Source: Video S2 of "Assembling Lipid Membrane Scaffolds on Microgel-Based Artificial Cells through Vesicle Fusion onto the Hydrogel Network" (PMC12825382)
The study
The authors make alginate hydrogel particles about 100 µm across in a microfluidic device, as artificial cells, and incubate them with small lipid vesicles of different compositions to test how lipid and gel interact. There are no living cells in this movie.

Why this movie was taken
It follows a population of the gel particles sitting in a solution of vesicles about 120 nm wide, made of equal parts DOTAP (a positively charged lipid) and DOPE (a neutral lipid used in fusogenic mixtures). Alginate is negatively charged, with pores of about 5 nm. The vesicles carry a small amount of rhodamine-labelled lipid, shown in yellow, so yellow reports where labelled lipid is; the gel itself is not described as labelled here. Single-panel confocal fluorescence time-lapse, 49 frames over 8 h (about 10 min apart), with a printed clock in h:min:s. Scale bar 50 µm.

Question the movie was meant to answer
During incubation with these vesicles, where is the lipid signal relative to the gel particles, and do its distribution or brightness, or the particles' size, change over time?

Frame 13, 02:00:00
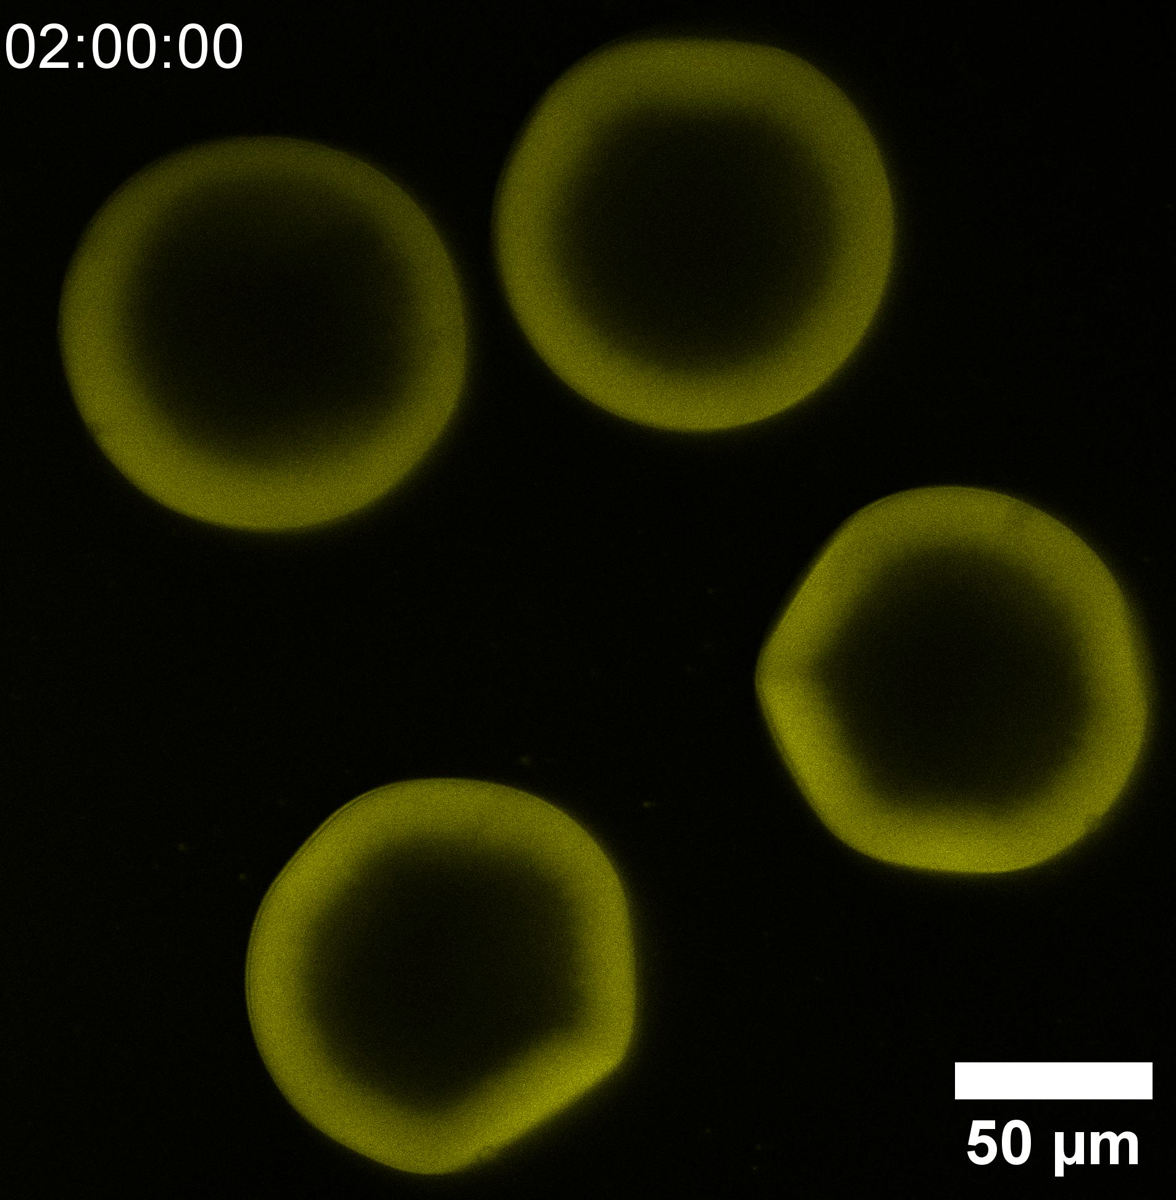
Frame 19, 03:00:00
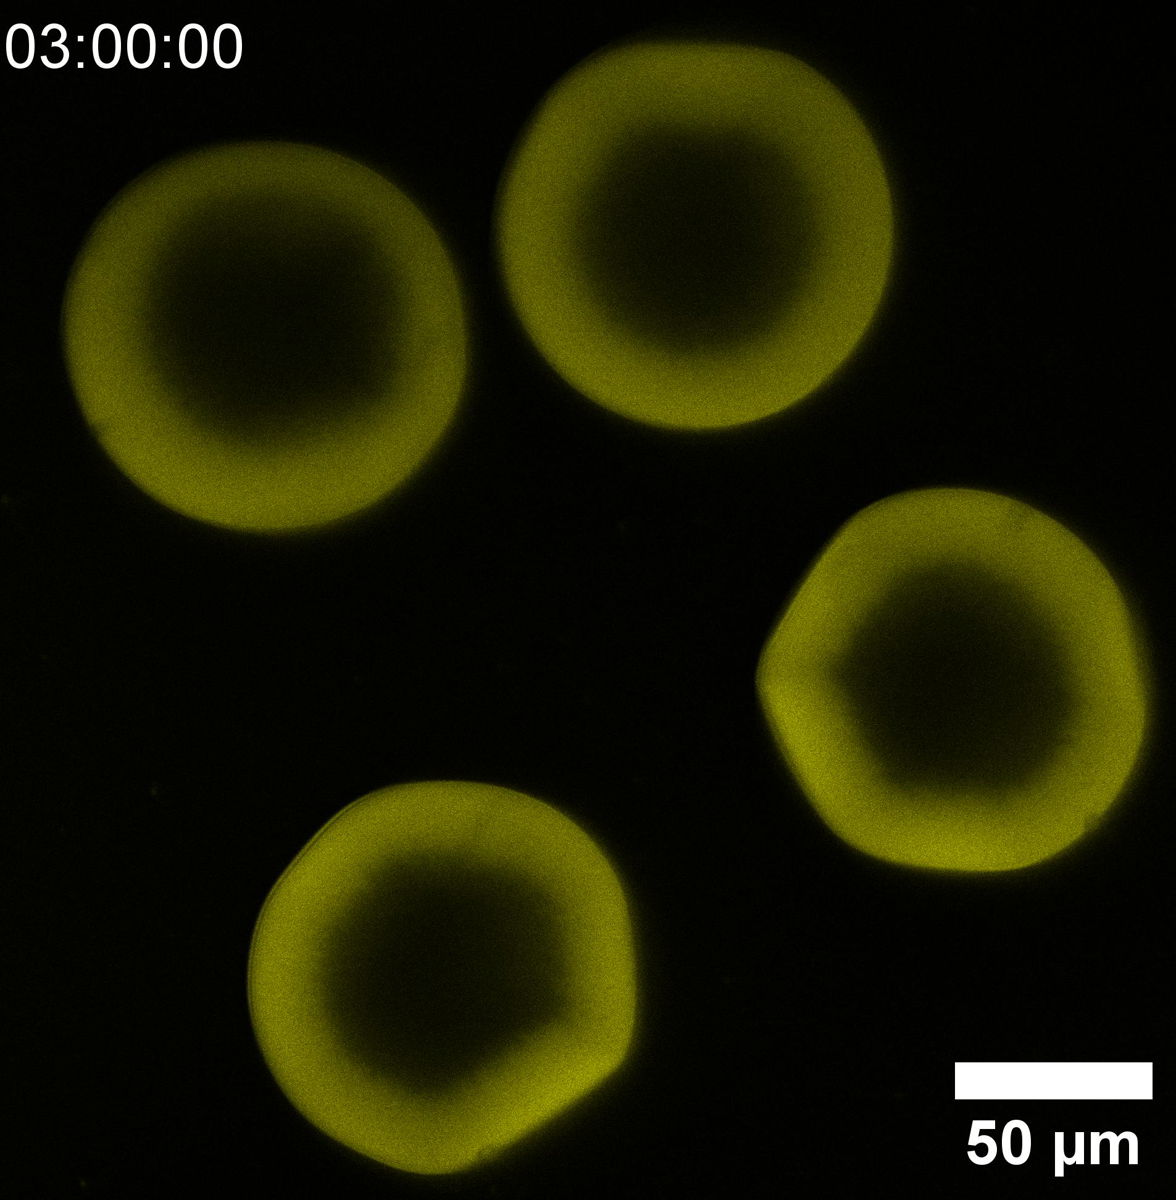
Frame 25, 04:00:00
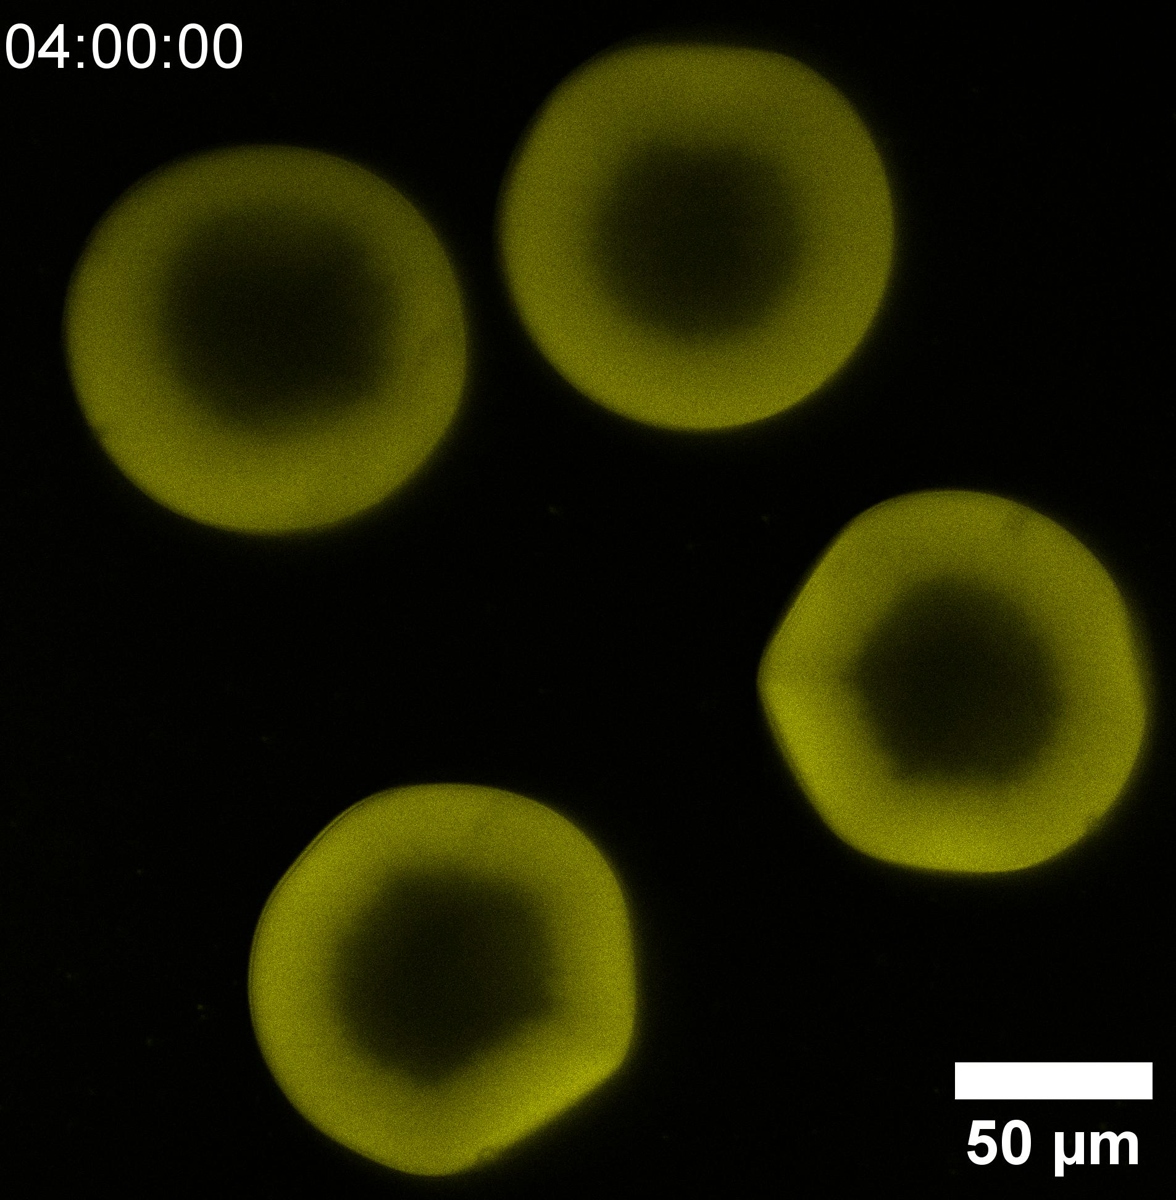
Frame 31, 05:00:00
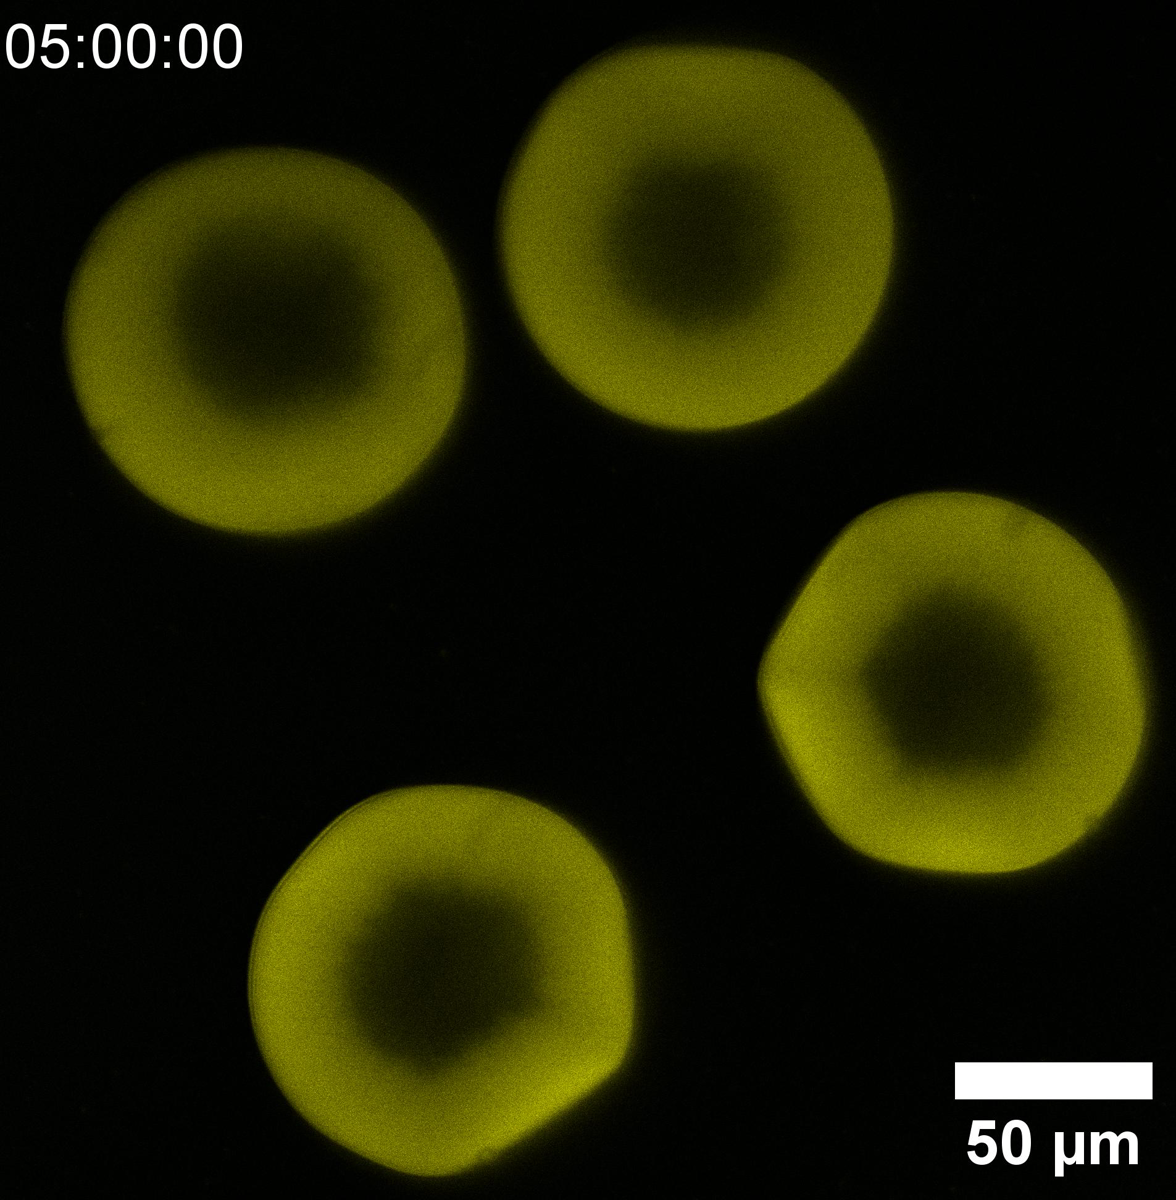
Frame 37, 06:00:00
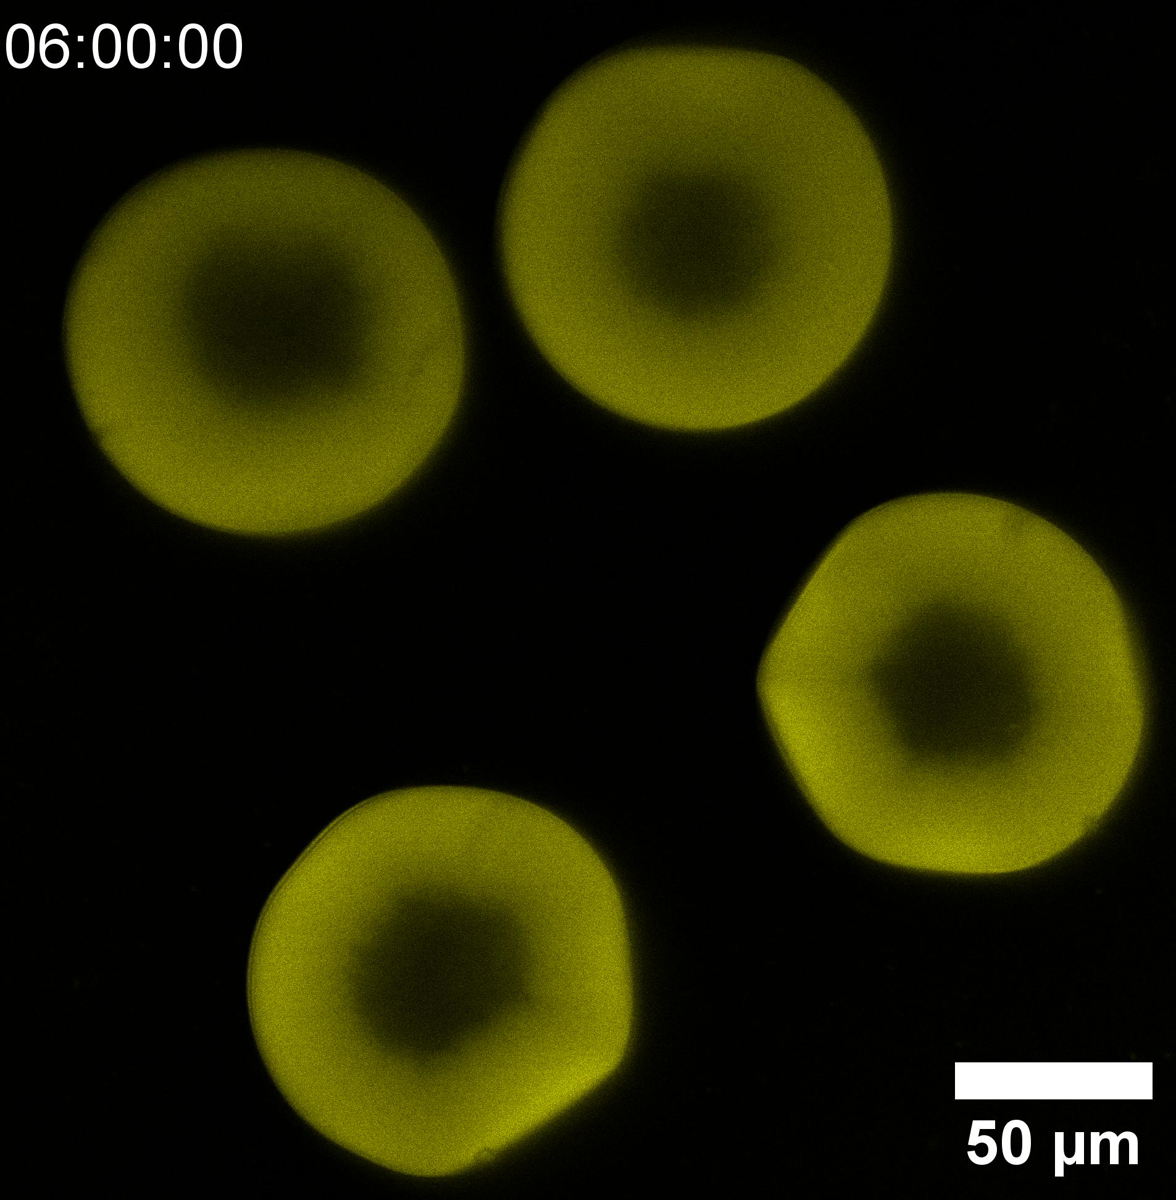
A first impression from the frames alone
The loading front roughens as it advances, from a smooth ring to a notched or star-like core. Seen: the front is smooth at 1-2 h but gains corners and micrometre-scale notches from about 3 h, and by 7-8 h the cores look star-like or squarish. Notches tend to stay on the same sides while the core shrinks. Established: plain diffusion should smooth short-wavelength irregularities, not preserve or enlarge them. Inference: the front may be revealing frozen-in structure in the gel (uneven crosslinking, or the radially aligned channels known in some ionically gelled alginates), or it may be unstable because loaded gel transports lipid better than unloaded gel. The second idea would be new for lipid loading: lipid opening its own path.

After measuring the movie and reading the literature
Lipid front has fine teeth, not growing stars
As lipid soaks into gel beads its inner edge carries real but very shallow teeth a few micrometres wide that are replaced as the edge advances, while the star-like look of the last dark core comes mostly from coarser corners that stay about the same size as the core shrinks.

What was untestable comes first: the gel is unlabelled, so gel density could not be compared with the teeth, and no movie of a uniform gel exists. The cause is therefore inferred.

Positively charged vesicles load negatively charged alginate beads from outside, leaving a shrinking dark core. The first reader saw the core edge turn from smooth to star-like. Part of this is real. Fine teeth sit on the front in 4 of 4 beads of Video S2 and in the single bead of Video S3, and agree between odd- and even-frame averages that share no noise (r 0.60-0.91). They are a few micrometres wide but only about 0.1-0.2 um deep after blur.

The growth claim mostly fails. Teeth exist by 1-2 h. Coarse roughness grows in 1 of 5 beads and falls in 4; intermediate roughness doubles in 2, is flat in 2 and falls in 1; the finest band rises slightly in 4 of 5. The star look is largely constant-size corners on a core of half the radius, although cores A and B do become less convex than smooth nulls. In C and D the corners follow an inward offset of the bead outline throughout (0.83-0.95); B does so early, A does not.

Persistence depends on scale. Coarse notches last: modes 7-12 still correlate 0.73 after 5-8 um, and in A 0.69 beyond 8 um. Fine teeth do not: modes 13-24 fall from 0.73 to 0.14 by 8-12 um, while an injected fixed-angle pattern is recovered at 0.82. Yet at a fixed place the pattern survives an hour after the front passes, in 24 of 24 comparisons, then fades. That argues against long radial channels and against fingers that keep growing, and for short-range texture that changes local loading until binding saturates.

Is that texture old or new? Supplementary Fig. S7 shows a nearly plain bead at the start and a granular one with short radial streaks after 2 h. It may have been revealed by lipid or created by it; one bead cannot decide. The paper mentions a change in optical texture, calls the full coating homogeneous, shows uneven cores in Fig. S9, and does not measure front shape in what I read.

Inward-moving loading fronts are well known in oppositely charged gels (PMC8774790, PMC7558656). What remains is a small addition: fine, short-lived front texture. Mapping labelled alginate before and during loading, which the paper's methods allow, would settle it.

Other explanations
Noise or tracing error: excluded for the teeth (odd/even agreement); 3%.
Fixed shading or debris: real for a few streaks, but it would not fade or concentrate at the front; 5%.
Loading-made texture (lipid-alginate domains or local shrinkage at the front): fits Fig. S7 and in-place persistence; not separable here; about 30%.
Long radial channels: predict fixed angles over the radius; against, modes 13-40 lose memory where an injected fixed-angle pattern is recovered at 0.8-0.9; 5% for channels over about 10 um. Fixed angles are a fair test in round B, less so in angular C and D where the front moves along local normals. Short radial elements of several um are compatible and are suggested by Fig. S7.
Self-facilitated instability: predicts growth, lasting fingers, selected spacing. Coarse hourly slopes are 0.82-1.16, front amplitude ratios scatter around 1, no robust spectral peak. For it: ratio above 1 in modes 13-24 at the first step in 4 of 4 beads, and modes 7-12 grow in A and B. About 8%.
Offset geometry alone: fails to give the teeth.

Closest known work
PMC12825382 (source; opened, passages and figures): same beads and penetration, texture change in Fig. S7, no front-shape measurement.
PMC8774790 (nearest other paper; opened, passages): cationic amphiphile enters polyacrylate microgels as a shell with a sharp inward-moving boundary, sometimes as discrete domains. Same kind of loading front; differs in small amphiphile and phase transition, and no tooth measurement was found in the passages read.
PMC7558656 (opened, passages): review of core-shell loading and frontal binding in oppositely charged gels; no tooth statistics in those passages.
PMC8871698, PMC5736733, PMC4964332 (not opened, search openings only): alginate heterogeneity at local scale; kinetic roughening elsewhere. Leads only.
Left as new: the size, short memory and fading of front teeth in lipid loading of alginate.

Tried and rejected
Maximum-gradient tracing was noise-limited and exaggerated late roughness. The first S3 scale was wrong (13 use 0.105 um/px); corrected to 0.15625 in a check, and only the picture from a check is used for S3. S3 offset prediction is unreliable (2.34 um; segmentation). Rows of a check that leave the bead are ignored. Tooth wavelength of 6-7 um came from a 3-10 um filter and is dropped. The first persistence test used a constant arc-length filter that discards fixed-angle structure as R shrinks, so it was repeated with fixed modes and an injected control. Modes 7-20 to last frame mixed corners and teeth; the same call shows modes 2-6 resembling the last frame only 0.49-0.63 early in A and B, so coarse persistence over the whole movie is weak there.

